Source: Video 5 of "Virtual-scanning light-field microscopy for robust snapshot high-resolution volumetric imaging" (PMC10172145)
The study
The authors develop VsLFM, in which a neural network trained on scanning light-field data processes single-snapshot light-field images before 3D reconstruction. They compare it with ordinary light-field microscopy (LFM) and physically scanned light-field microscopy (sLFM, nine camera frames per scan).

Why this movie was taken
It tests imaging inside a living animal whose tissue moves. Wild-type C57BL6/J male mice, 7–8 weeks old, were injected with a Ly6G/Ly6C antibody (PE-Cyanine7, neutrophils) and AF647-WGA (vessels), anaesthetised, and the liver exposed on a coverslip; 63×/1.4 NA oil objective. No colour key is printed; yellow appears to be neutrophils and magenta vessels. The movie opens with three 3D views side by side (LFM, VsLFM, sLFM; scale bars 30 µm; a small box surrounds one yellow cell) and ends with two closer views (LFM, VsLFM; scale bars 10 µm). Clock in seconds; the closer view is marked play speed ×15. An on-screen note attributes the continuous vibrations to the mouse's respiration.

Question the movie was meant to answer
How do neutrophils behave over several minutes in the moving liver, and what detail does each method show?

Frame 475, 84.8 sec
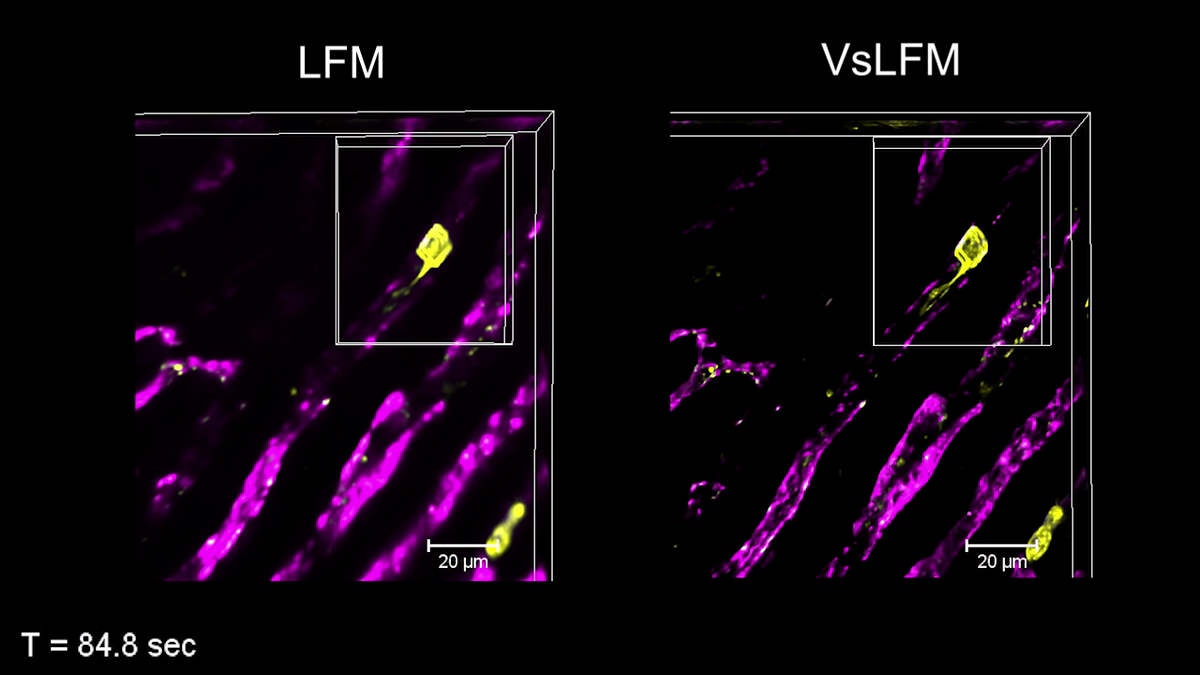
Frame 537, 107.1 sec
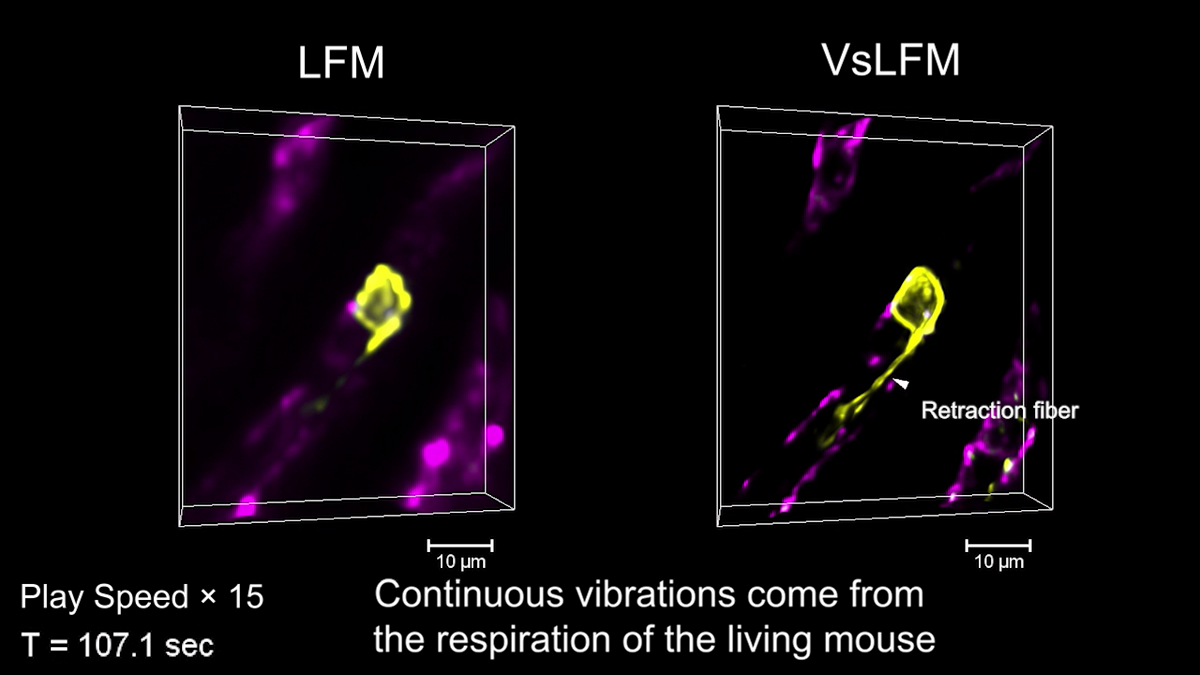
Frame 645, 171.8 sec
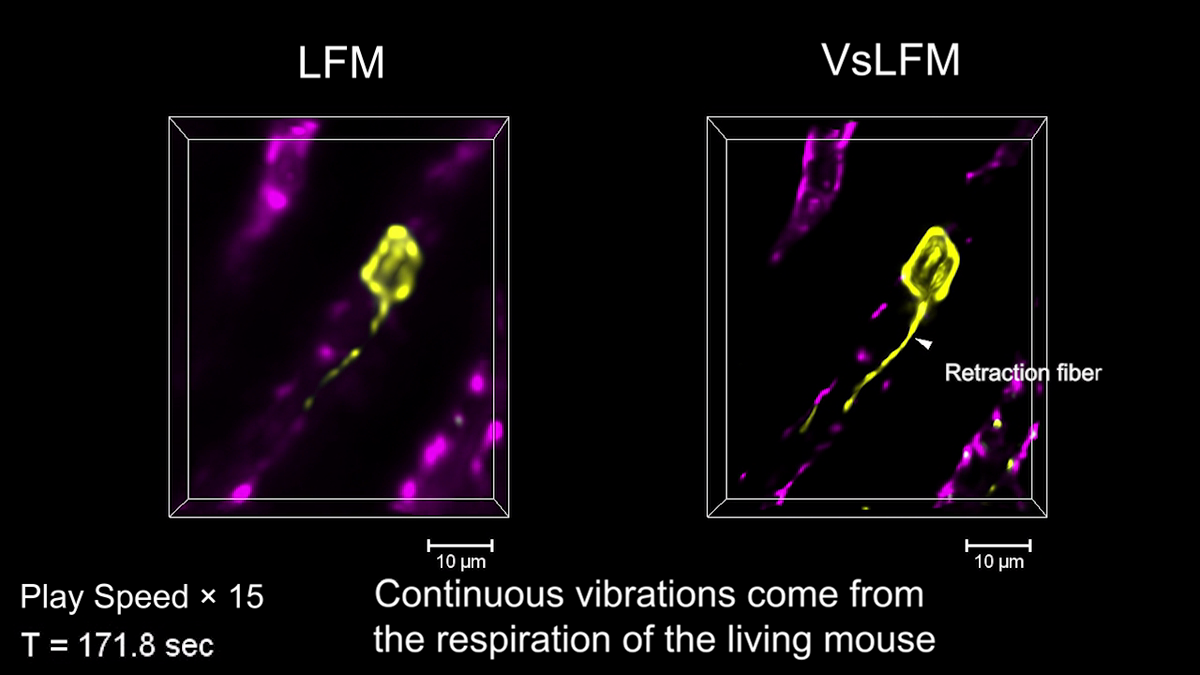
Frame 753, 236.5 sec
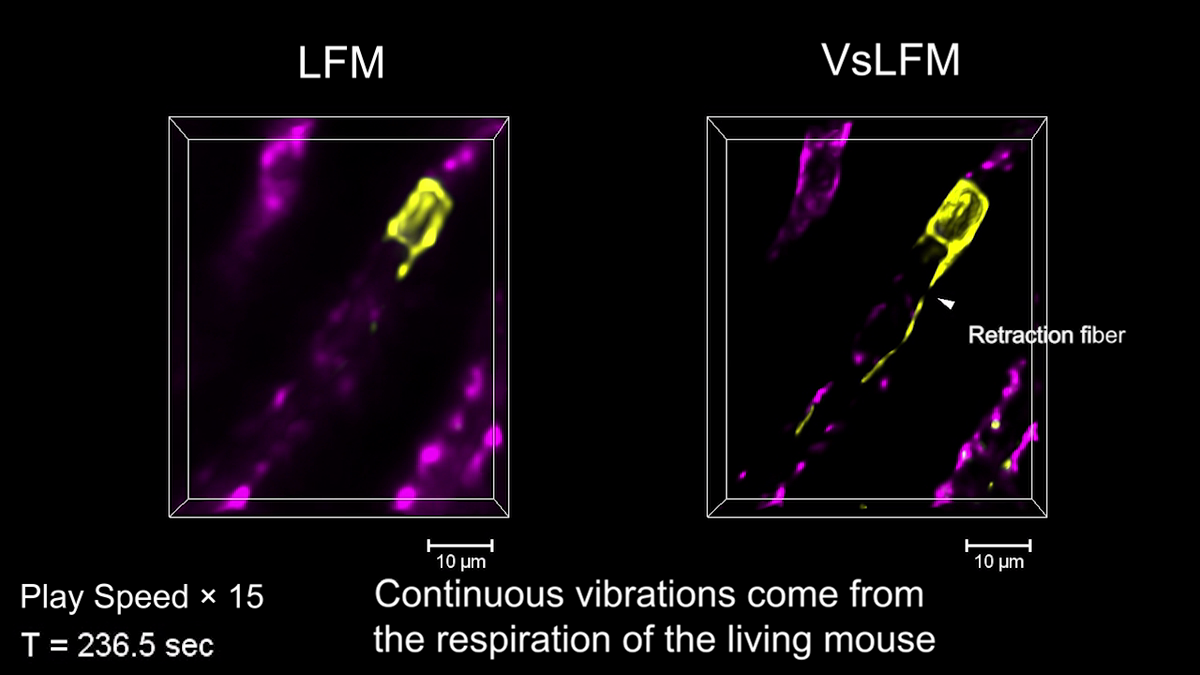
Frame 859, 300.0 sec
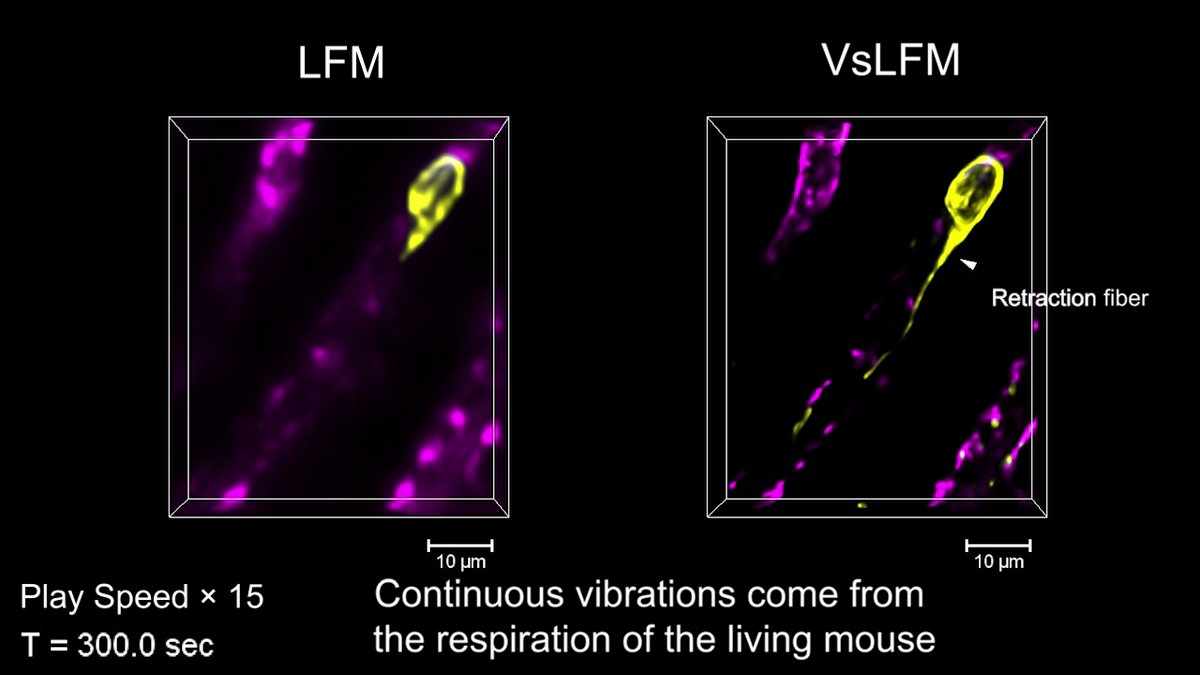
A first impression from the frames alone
One branch of the tail separates and stays on the vessel wall as a fragment. Seen: the tail is forked early on. By about 150 s one branch has become a short piece apart from the main strand, and it remains beside the same WGA-labelled wall to 300 s. Inference: the neutrophil sheds membrane carrying Ly6G/Ly6C onto endothelium, where it is not washed away for over two minutes. It could later be read as a signal or cleared by Kupffer cells. The detaching mechanism is not visible, and a bridge below detection could still connect it.

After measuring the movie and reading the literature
A crawling neutrophil leaves a tail piece behind
In one white blood cell crawling along a mouse liver capillary, a sliver about 5-6 micrometres long at the tip of its forked tail comes apart and stays in place for over two and a half minutes, a kind of shedding already described in mouse liver.

Several tests this claim needs could not be run: continuity by bleaching or photoconversion, markers for Kupffer cells or platelets, raw 3D data, and a view of the wall before the cell arrived. What follows rests on one piece from one cell in one movie.

Neutrophils crawling inside liver capillaries trail thin membrane strands. Here a cell's tail ends in a fork. No separate piece is found in 24 of 24 frames up to 111 s at the threshold used, though a faint dot is seen from 109 s. The dot lies just beyond the left branch. It is joined to the tail in 14 of 16 frames from 112 to 130 s, then separate. The view rotates then, so both the joining and its end may be effects of viewpoint. From 136 s to 300 s the piece is separate in 138 of 138 frames. Most of the left branch is not left behind: it withdraws or fades into the surviving strand. So the residue is the tip of a branch rather than the branch. As the strand retreats, the gap grows from 3 to 9 µm while the piece stays nearly fixed to the tissue.

Several results count against a simple reading. The piece almost vanishes at 141-146 s, so linking the early dot to the later piece is inference. It then brightens about tenfold, which breakage alone does not predict; other yellow spots change in both directions, so a local focus change is plausible. The main strand is continuous in 66 of 66 frames up to 215 s but in only 30 of 72 later, so late gaps do not prove breakage. Rotation shows that the piece and the wall bead it seems to touch lie at different depths. Ordinary LFM shows nothing before about 200 s.

The best explanation is an adhered tail tip that broke away, about 70% likely. Separation and persistence in the image are seen. Breakage and membrane identity are inferred. Its cause, attachment to endothelium, signalling and clearance are untested.

The source text describes only fibre formation, and Fig. 5 shows no such event; Supplementary Fig. 16 was not available. The nearest paper, PMC11994454, already reports neutrophil retraction fibres breaking in mouse liver and leaving retractosomes in vessels. PMC10897202 reports stationary neutrophil vesicles on liver endothelium and inside Kupffer cells. The process is known. All that is left is an elongated fork-tip piece, seen once.

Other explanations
(a) A thread below the display floor still joins it: about 0.15. For: background is clipped to zero; the strand itself flickers, continuous in only 30 of 72 late frames. Against: no rejoining in 138 of 138 frames, no bridge in averaged frames, and the piece does not follow the cell.
(b) An older deposit, or antibody on the wall, came into view by axial shift: about 0.12. For: near-disappearance then brightening; the lower WGA signal beside it falls from about 13,000-19,000 to about 2,000; a box-edge dot brightens. Against: it appears at the fork tip; other yellow spots go both ways. The frames before the cell passed do not exist in the movie.
(c) Network or rendering artefact: about 0.03. Against: persists through breathing motion; weakly present in LFM late.
(d) Platelet or Kupffer uptake, or a NET strand: no marker; low and untested.

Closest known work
Nearest: PMC11994454 (opened; Nat Biotechnol 2024): in living mouse liver with Ly6G and WGA, retraction fibres of crawling neutrophils break and retractosomes are left behind in vessels (Fig. 4c,d). Same tissue, process and nearly the same labels. It differs in showing strings of sub-micron beads; here one elongated 5-6 µm piece at a fork tip.
PMC10897202 (opened; Sci Rep 2024): real-time release of Ly6G+ vesicles by polarised neutrophils in liver sinusoids, most attached to endothelium and stationary, some inside Kupffer cells, also in healthy mice. It differs in counting vesicles under 3 µm as single, larger ones as clusters.
PMC7806483 (opened): detached elongated uropods (neutrophil-derived trails), filmed in vitro on fibronectin.
PMC10431918 (opened): delayed uropod detachment in extravasating leukocytes; no residue described in the passages read.
PMC9786993 (abstract only): retraction fibres and migrasomes in general.
Left as new: only the elongated shape and fork-tip origin, in one event.

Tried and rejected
Dating separation at 136 s by strand pixels in a box: replaced by component tracking, which gives 131 s but in a rotating view. Bridge search by averaging and 15-fold gain: none seen, weak because of clipping. Late gaps as proof of breakage: rejected, since the main strand fails the same control in 42 of 72 late frames. Brightening as growth of the deposit: rejected as unsafe. Raw LFM as independent dating: too blurred. Body brightness is saturated and body area is cut by the measuring box; neither used. Reporting Summary text search: void, image-only PDF.

